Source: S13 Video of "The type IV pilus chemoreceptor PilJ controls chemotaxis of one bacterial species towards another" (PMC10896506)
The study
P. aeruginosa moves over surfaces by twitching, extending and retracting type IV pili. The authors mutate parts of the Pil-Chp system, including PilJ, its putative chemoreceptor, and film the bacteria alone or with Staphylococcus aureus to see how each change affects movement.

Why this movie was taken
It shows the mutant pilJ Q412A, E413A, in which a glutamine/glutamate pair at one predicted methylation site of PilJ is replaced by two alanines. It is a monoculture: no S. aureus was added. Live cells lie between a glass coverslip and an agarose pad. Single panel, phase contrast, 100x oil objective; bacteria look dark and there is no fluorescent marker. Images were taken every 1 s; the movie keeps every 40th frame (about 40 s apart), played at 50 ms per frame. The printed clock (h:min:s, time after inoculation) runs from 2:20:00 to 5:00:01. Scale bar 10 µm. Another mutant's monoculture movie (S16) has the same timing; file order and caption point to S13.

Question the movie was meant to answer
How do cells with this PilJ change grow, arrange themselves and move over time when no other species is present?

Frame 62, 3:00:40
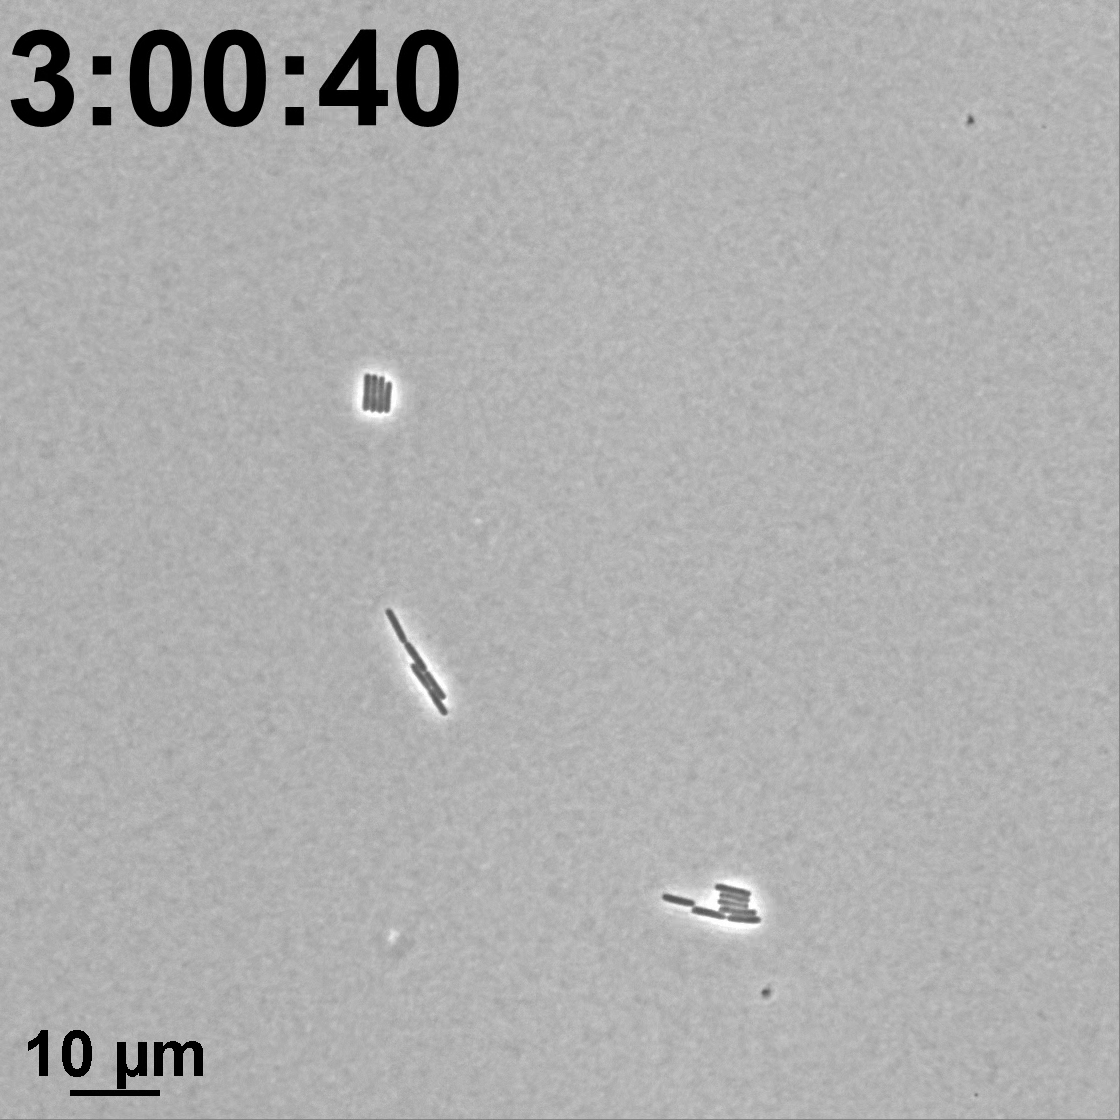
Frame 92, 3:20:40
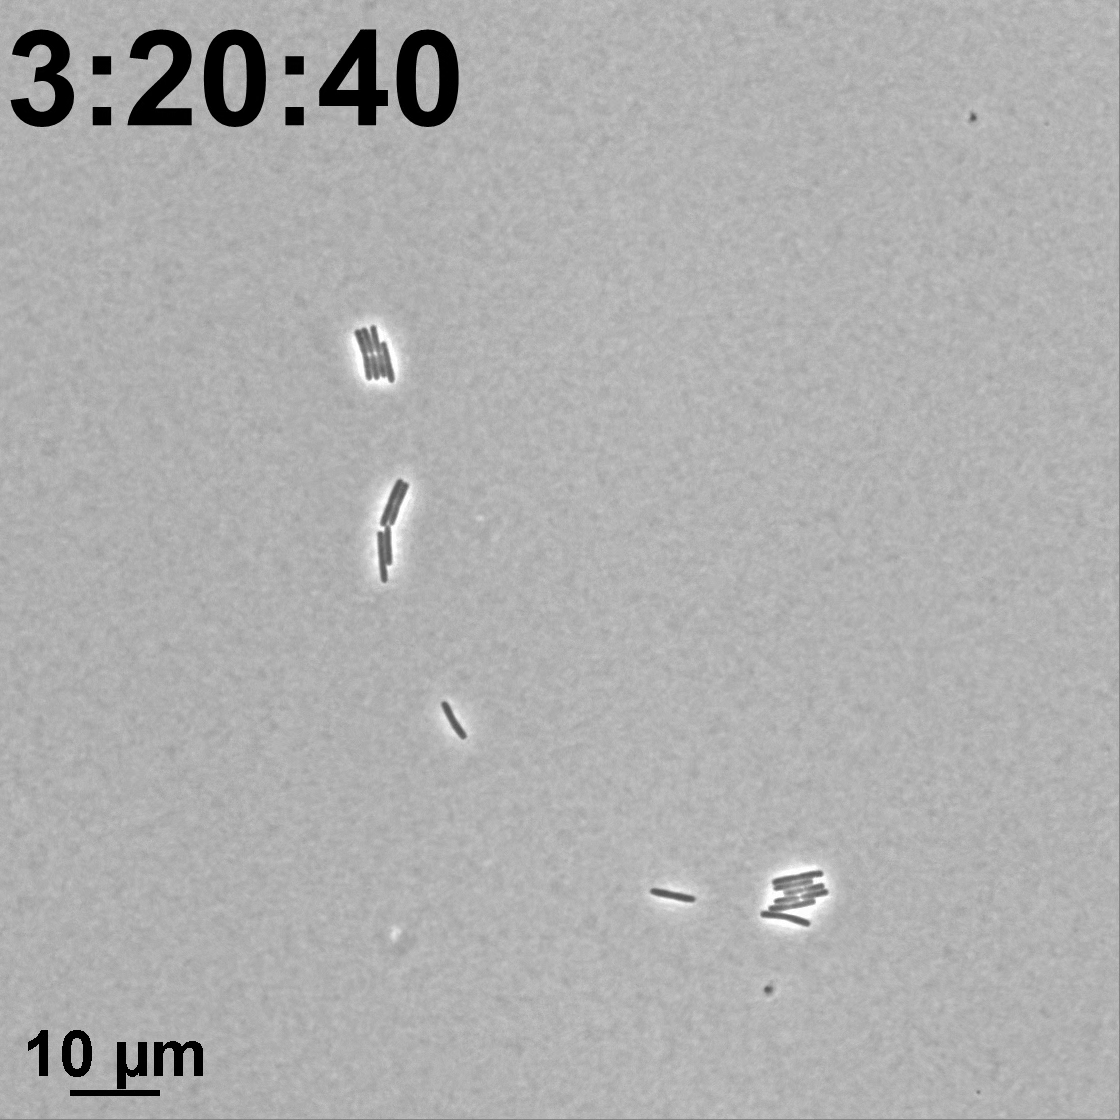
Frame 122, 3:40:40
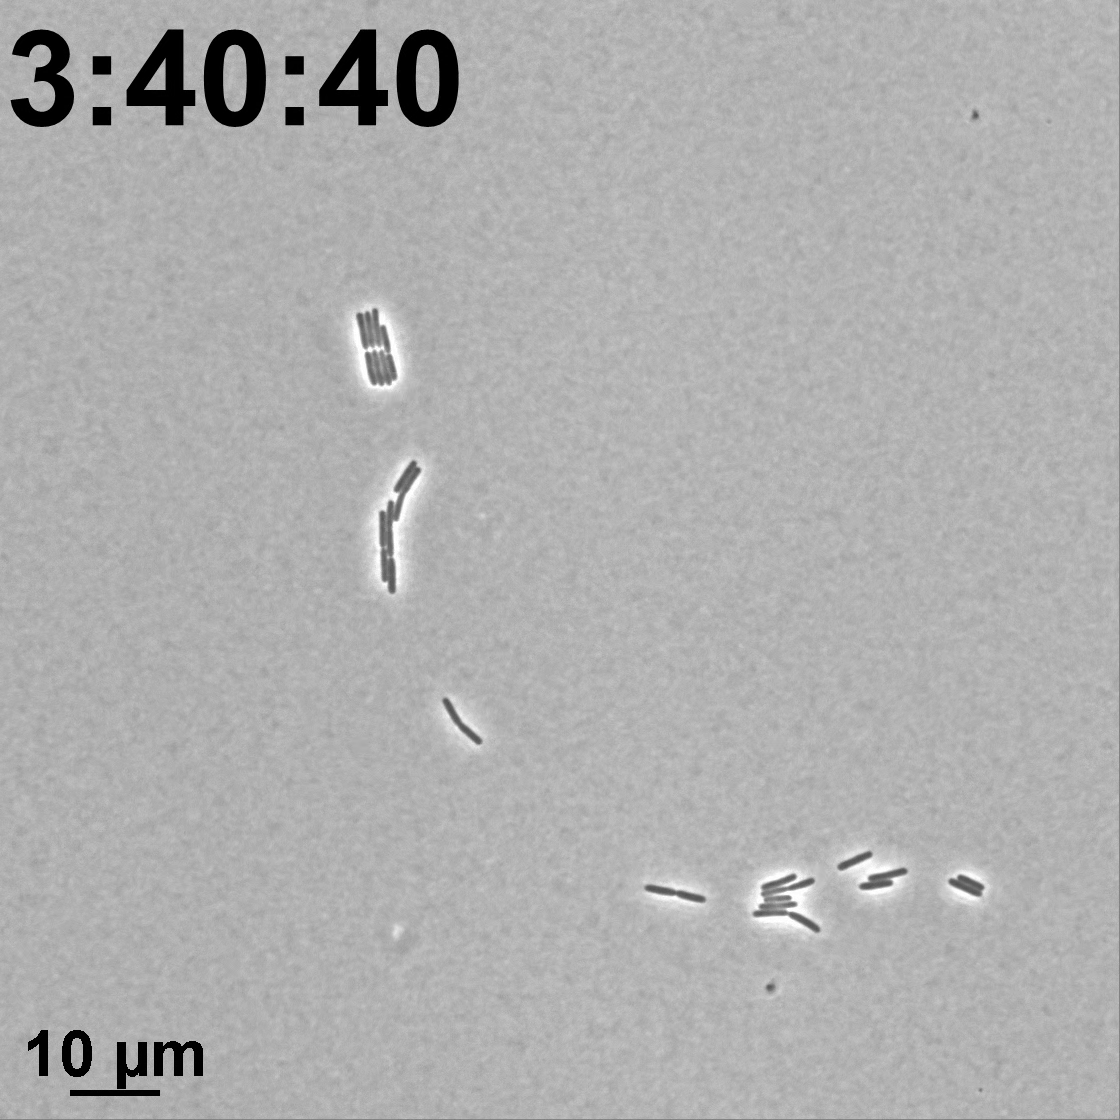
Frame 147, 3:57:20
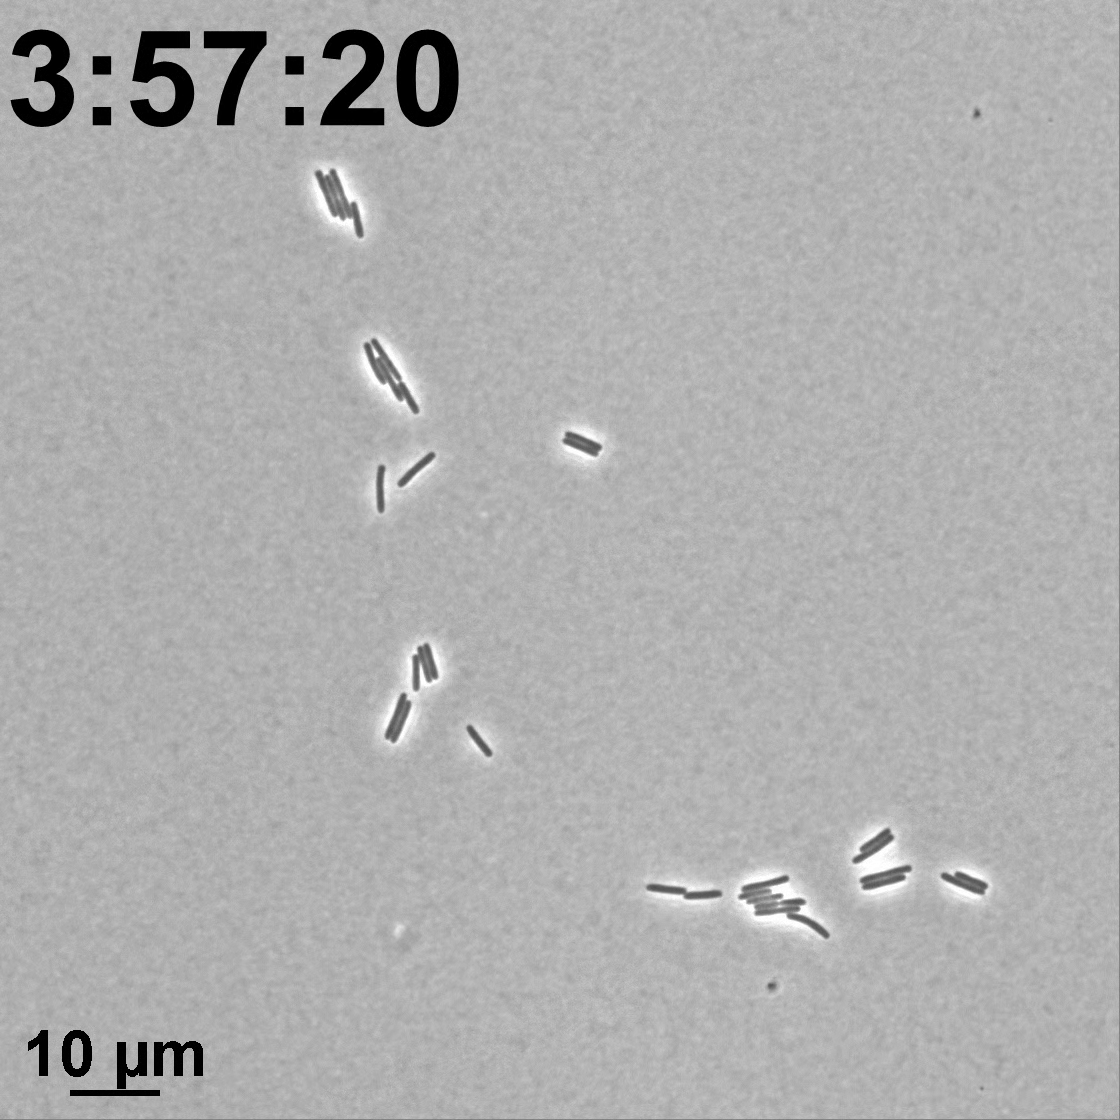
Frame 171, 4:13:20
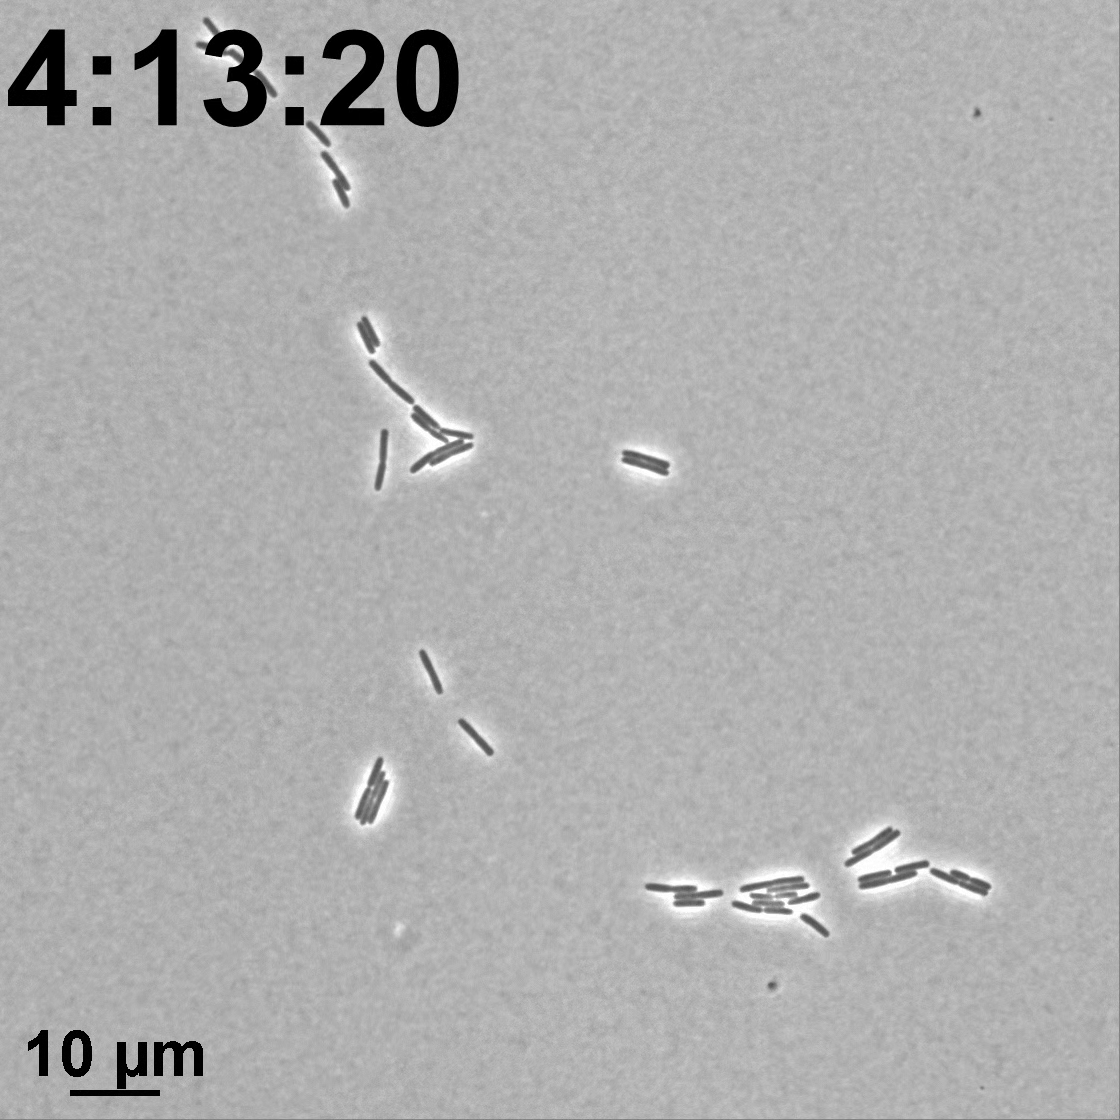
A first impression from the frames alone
Dispersal comes in bursts that tend to follow division, with a shared quiet phase while cells elongate. Seen: travel is strong at about 2:47-3:05, after the 2:30-2:45 divisions. Every group is then nearly still from about 3:10 to 3:30 while rods lengthen. Travel resumes after the 3:25-3:40 divisions, and again during and after the later, looser waves. Many movers are short daughters. Inference: pilus activity or adhesion may depend on cell-cycle stage, for example through second messengers split unequally at division. Exceptions exist (some groups divide and stay, some longer rods move), so this is a statistical bias at most. Common descent alone could synchronise the bursts.

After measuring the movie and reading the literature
Bacterial crawling bursts repeat each generation, one movie
In one movie of a mutant crawling bacterium, movement rose four times, about 40 minutes apart, in step with cell growth and division; in the movie asked about, a different mutant, only one strong burst is clear and movement did not jump right after division.

What could not be tested comes first: no wild type was measured, no lone-cell analysis was done, and the S16 bursts were not checked by eye at close spacing. The direct test of 'travel follows division' in S13 was null early: 24 of 45 mother-daughter pairs rose in the first 5 min and 23 of 38 at 5-12 min. Only 12-20 min showed a rise, 20 of 28, p=0.023 uncorrected.

The reader's central event is real. In S13 the small colony spreads between about 2:46 and 3:05 and then nearly stops. Mean displacement per 2 min rises from 0.5 to 4.8 µm and returns to 0.5. Pixel turnover and a tracking-free measure agree, and it is visible by eye. This is one clear burst. Later the vacated fraction only ranges from 0.20 to 0.34.

The stated phase needs correcting. Short cells are already 70-90% at frames 24-53, while movement peaks at 54-68. The quiet phase runs into the second division wave. Across 78 detected births, movement is low at 0-3 min, double at 8-12 and low at 20-27, but partly recovers at 27-40; and the 4 births before frame 75 moved at once. Tracked displacement falls with length (rho -0.17), whereas the tracking-free measure gives +0.08 with a shallow hump. The length trend is unresolved.

The best support comes from a different mutant. In S16 the vacated fraction rises 4 times about 60 frames (40 min) apart, from 0.02-0.11 to 0.26-0.39, while the share of short cells repeats at the same period and peaks slightly earlier. Movement is highest at 3.9-4.5 µm (0.35) and lowest at 6-7.5 µm (0.05). Rises begin while most cells are still under 4 µm.

I infer, at about 50%, a stage-dependent bias in these two mutants, made visible by shared descent. Mechanical release from packed rafts is the strongest rival. No pilus or messenger was imaged, so the proposed unequal inheritance is untested.

The paper passages read describe early dispersal, elongation and run-rest movement, not bursts or division timing; Fig 3 has no time course. Figs 4 and 5 and the supplements were not opened. The nearest paper opened places pilus machinery at future division sites without timing movement in the passages read. The next test is speed against age for lone cells in the 1 s data, mutant and parent.

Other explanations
1. Common descent alone. It synchronises divisions but does not by itself predict movement keeping its phase over 4 rises in S16. It could explain S13 as one shared onset. About 15%.
2. Mechanical release: packed newborn sisters cannot slide until growth opens or buckles the group. For: early S13 and all of S16 are packed, and the S13 burst follows a buckled chain. Against: nothing decisive; not tested on lone cells. About 25%; it can coexist with stage dependence.
3. Measurement bias: a following sister can hide a newborn's exit, fast cells lose tracks, packed cells segment imperfectly. The two measures disagree on the length trend. It cannot make the S13 burst, seen by eye. About 10% for the stage effect.
4. Instrument rhythm: frame-difference spikes every 30 frames in S13. The S16 period is 60 frames and matches its length cycle; S13's second rise (about 3:45-4:05) does not coincide with S16's (about 3:30-3:50). About 5%.

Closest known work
Nearest opened: PMC5285504 (keyword passages). Type IV pilus machinery is placed at future division sites so both daughters are poised to extrude pili on separation. Same: links pili to division. Differs: the passages do not time movement. Left as new: movement measured against length cycle, in one movie each of two mutants.
PMC3861689 (opened, keyword passages): daughters differ in c-di-GMP after division, affecting flagellar swimming; different motility.
PMC5515259 (opened, keyword search only): tracks P. aeruginosa twitching under varied nutrients; no match for division, daughter or cell length.
PMC10653833 (abstract only): in Myxococcus xanthus PilQ goes mostly to new poles of daughters, which would fit a lag.
PMC11868832 (abstract only): single-cell pilus tracking; cell cycle not mentioned there.
The asymmetric-division 'touch-seed-and-go' work is recalled from memory; the search did not return it, so it is an untested lead that could reduce novelty.

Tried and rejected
Early threshold segmentation merged packed cells; a curvature-based version separated most. Raw frame difference rejected for 30-frame spikes. 'Shorter cells move more' is not accepted because the trend changes sign between measures; the opposite is not accepted either. A larger multi-movie pipeline did not finish, so S1, S3, S5 and S14 have no measurement. Permutation nulls treat successive frames as independent and are too narrow. Most first-wave births in packed S13 groups were missed (4 detected before frame 75). Five literature searches only.

